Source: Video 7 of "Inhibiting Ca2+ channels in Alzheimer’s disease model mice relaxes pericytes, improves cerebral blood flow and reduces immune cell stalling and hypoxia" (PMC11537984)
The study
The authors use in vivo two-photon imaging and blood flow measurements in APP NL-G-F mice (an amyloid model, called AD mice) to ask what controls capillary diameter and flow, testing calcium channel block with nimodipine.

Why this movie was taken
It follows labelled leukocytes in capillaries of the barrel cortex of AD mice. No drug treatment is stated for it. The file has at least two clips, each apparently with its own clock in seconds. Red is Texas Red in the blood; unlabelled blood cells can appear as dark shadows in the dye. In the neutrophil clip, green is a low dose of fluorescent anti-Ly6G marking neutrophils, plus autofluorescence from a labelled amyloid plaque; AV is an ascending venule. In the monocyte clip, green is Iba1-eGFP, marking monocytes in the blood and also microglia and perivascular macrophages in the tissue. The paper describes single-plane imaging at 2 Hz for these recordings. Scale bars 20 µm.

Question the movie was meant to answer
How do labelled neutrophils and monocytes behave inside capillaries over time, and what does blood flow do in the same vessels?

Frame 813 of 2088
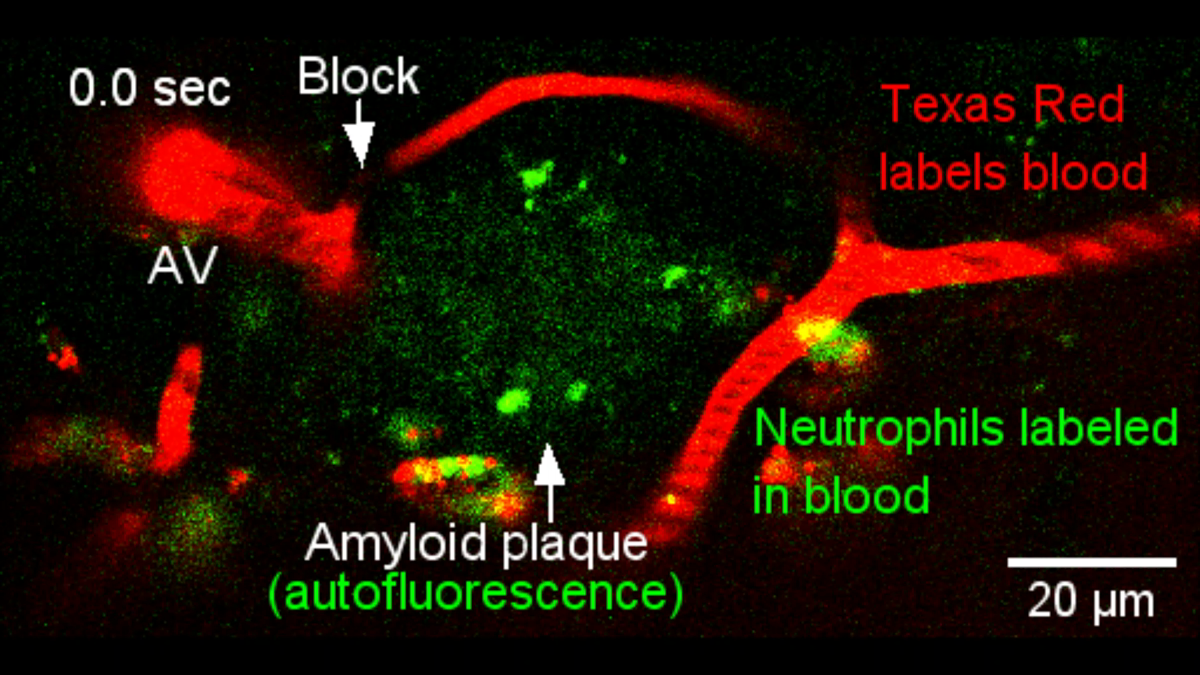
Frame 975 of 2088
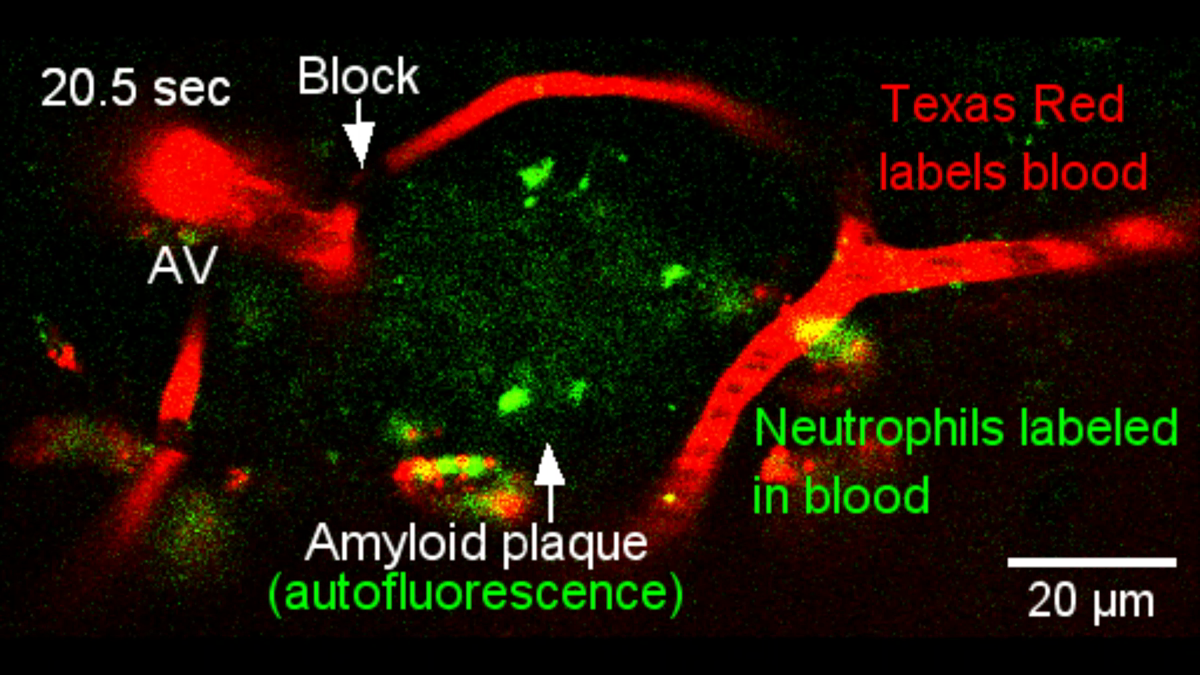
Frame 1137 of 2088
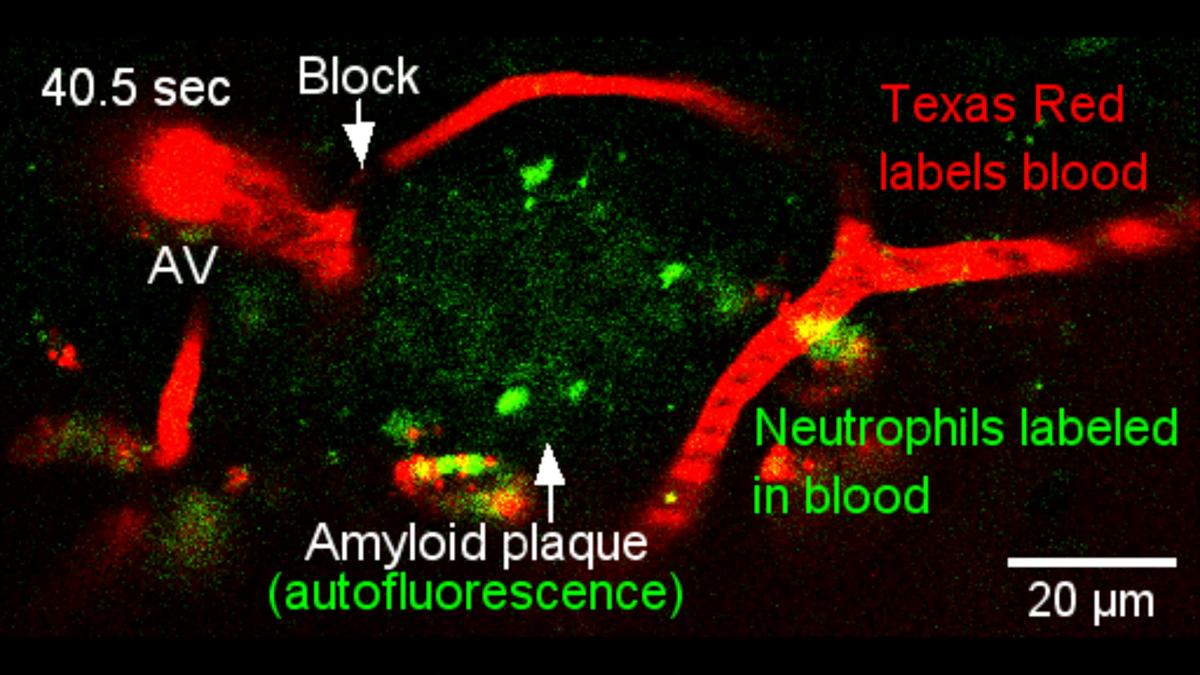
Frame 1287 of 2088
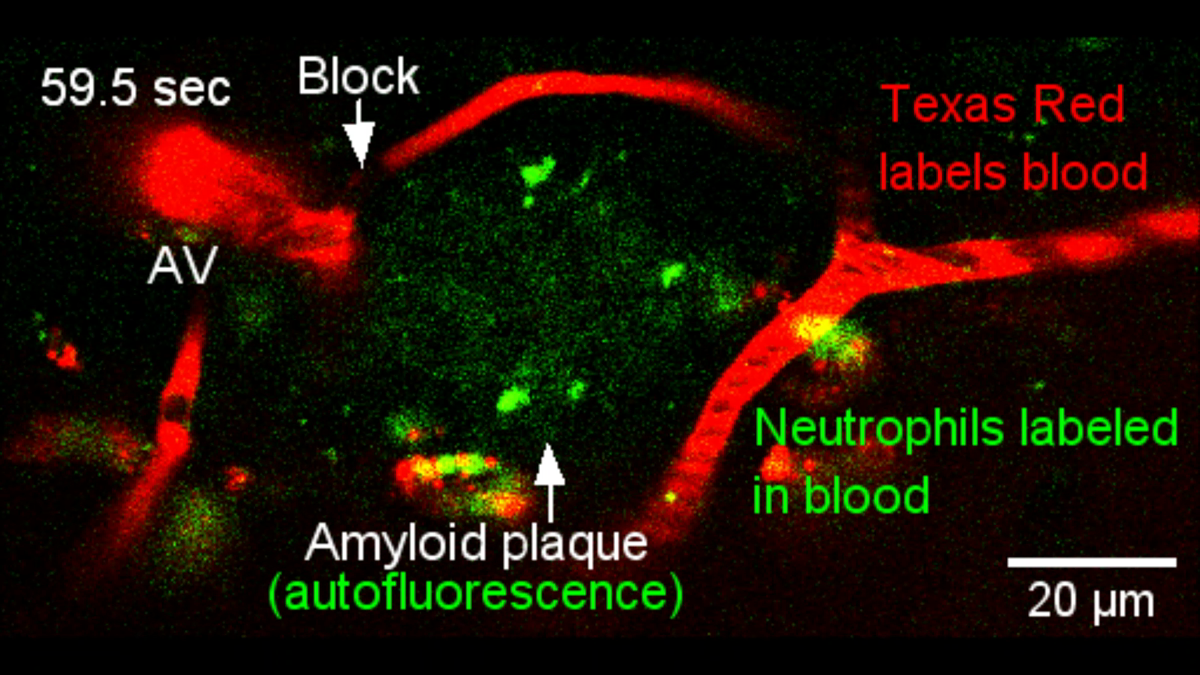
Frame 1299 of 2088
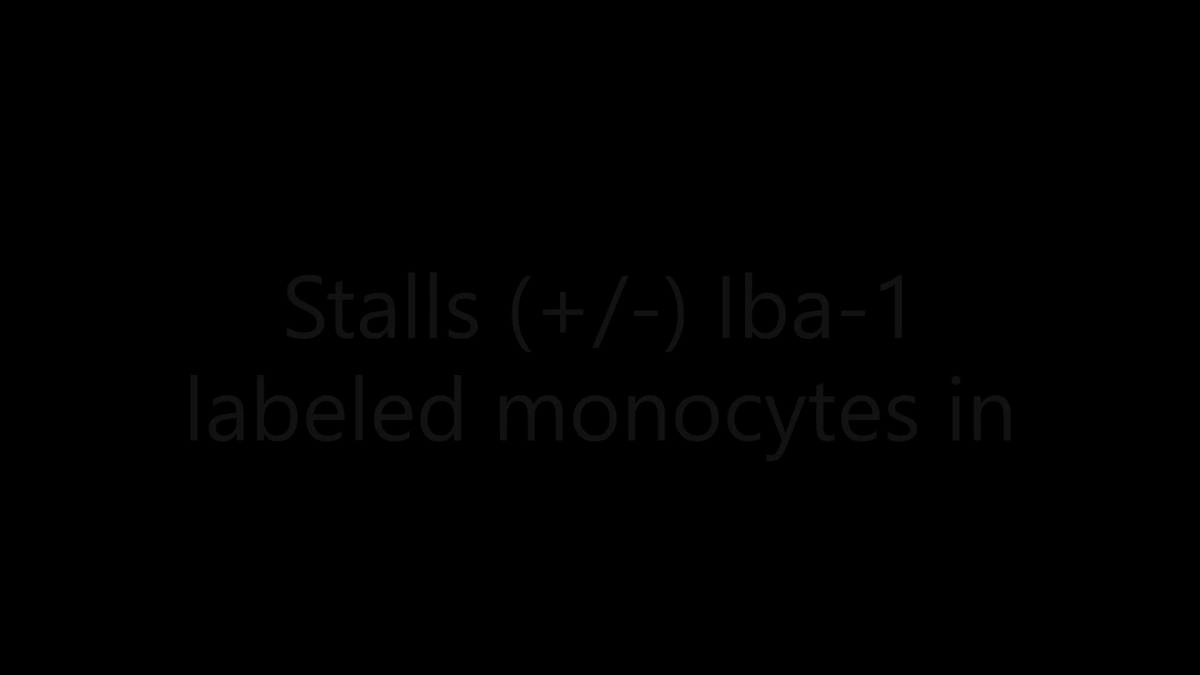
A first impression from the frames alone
A capillary stays blocked for at least a minute with no clear Ly6G signal at the plug. Seen: from 0.0 to 59.5 s the arch's Texas Red column ends at the same dark gap, shows no red-cell shadows and carries no clear Ly6G signal at the gap. Red-cell shadows keep rearranging at the far fork, and gaps keep changing in the capillary below the venule. Known: neutrophils are the usual suspects in stalled cortical capillaries. Inference: an unlabelled cell, wedged red cells, platelets, a narrowed lumen or a combination holds this branch shut. Leukocyte lodging may be only one route to stalling near plaques.

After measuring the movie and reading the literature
Minute-long capillary block without a labelled neutrophil
Next to an amyloid plaque, one brain capillary stays plugged for a full minute by something that shows no neutrophil label, but the movie's own title card already says so, and stalls without white blood cells had been counted before.

What kind of cell plugs this capillary cannot be tested here: there is no z-stack and no red-cell, platelet or general leukocyte label. What can be tested is whether the capillary stays blocked and whether a labelled neutrophil is at the plug.

The reader's observation holds for this one capillary. A dark gap about 7.2 µm long separates the dye-filled arch from the venule tributary in 119 of 119 frames over 59 s, and its length does not change. Red varies by 5-7% in the unsaturated ends of the arch, against 26-34% in two vessels where red cells visibly pass. The saturated middle of the arch tells nothing: a saturated spot in the lower fork branch is almost as steady.

The neutrophil label is missing at the gap in 119 of 119 frames, and the average there is below nearby tissue. Would a neutrophil have been seen? Probably: at 37.0 s, in one frame, a green, dye-displacing object crosses the tributary mouth 10.8 µm away, at about 14 times the local median. That is a single event. The arch ends five times more sharply at the gap than where it leaves the plane, which argues against a focus effect, although slight focus change during the minute is possible.

The dye outline suggests a plug volume near one or two red cells, well below the elongated neutrophil of Video 9. I favour red cells, perhaps with platelets (50%), over an unlabelled leukocyte (25%), but the outline is clear at only one of three positions.

The finding is not new. The title card reads 'Capillary stall lacking neutrophil (near amyloid plaque)'. The paper attributes about half of blocks to neutrophils and monocytes and the rest possibly to red cells, draws a neutrophil-negative block, stains stuck red cells, and plots stalls lasting the whole 60 s. In another amyloid line, 9% of stalls held only red cells and 5% platelets. That leukocytes are only one route to stalling is therefore sound but published; the cause of this plug is untested.

One side result: in the first clip, two boundaries of the block marked by the authors creep toward the venule at 4-5 µm per minute with negligible drift. This is clear in 1 of 4 blocks measured. The plaque plug and the Video 10 block move at most a fraction of a micrometre, and Video 6 is undecided.

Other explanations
1. Unlabelled leukocyte, 25%. For: monocytes are unlabelled in this animal; the paper finds them in blocks in 0.9% of capillaries; in another amyloid line 86% of stalls contain a leukocyte. Against: small plug volume; monocyte stalls are mostly brief (Fig. 5e).

2. Weakly labelled neutrophil, 7%. For: low antibody dose; only one labelled cell seen in the field. Against: gap green is below nearby tissue.

3. Narrowed lumen without a plug, 10%. For: the arch is thin, 2.1-2.6 µm against 3.8-4.5 µm in neighbours; the paper ties blocks to pericyte constriction. Against: the one clear outline is not narrower than the arch. No pericyte label.

4. Vessel leaves the plane, 8%. For: no z-stack; part of the lower fork branch dims with time (kymograph) and a reference blob fades 238 to 223, so slight focus change or bleaching is possible. Against: sharp end and continuous streak.

5. Plasma seeping past the plug, compatible with the above: dye cannot show it.

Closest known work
PMC11537984 (source, opened): same clip, same statement, same suggestion of red cells; only the measurements of this clip are added here.

PMC7303150 (opened), nearest outside paper: APP/PS1 mice on normal chow, stalls with a leukocyte about 86%, platelets 5%, only red cells 9%; wild type 0%, 50%, 50%. Same: leukocyte-free stalls typed in vivo in amyloid mice. Differs: other line, about 5 s per capillary.

PMC8754422 (opened): review, leukocytes as primary mediators. PMC8962364 (opened): pericyte loss raises stalling. PMC12340613 (opened): most stalls brief. PMC10020508 (opened): neutrophil review. PMC6508667: could not be opened.

Left as new: nothing in the main finding; possibly the creeping of a 'blocked' column.

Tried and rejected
Global drift of 0.3 px or less was pinned by burnt-in text; text-free regions gave 1-2 px and disagreed with each other, so motion is not rigid. Both gap edges also swing 2-3 px together near 15 s, which plaque drift does not match; tissue motion or a rocking plug, undecided, and it weakens the creep claim for this clip. Arch-end red rises 95 to 119 and mouth-end red falls over the minute: creep or focus change, not separable. Background spots at (420,90) and (1100,420) gave implausibly high green and were dropped. The first two Video 10 paths were poor and were replaced. Clip 1 green is clipped to black (0-0.7), so its Ly6G negativity is weaker evidence.

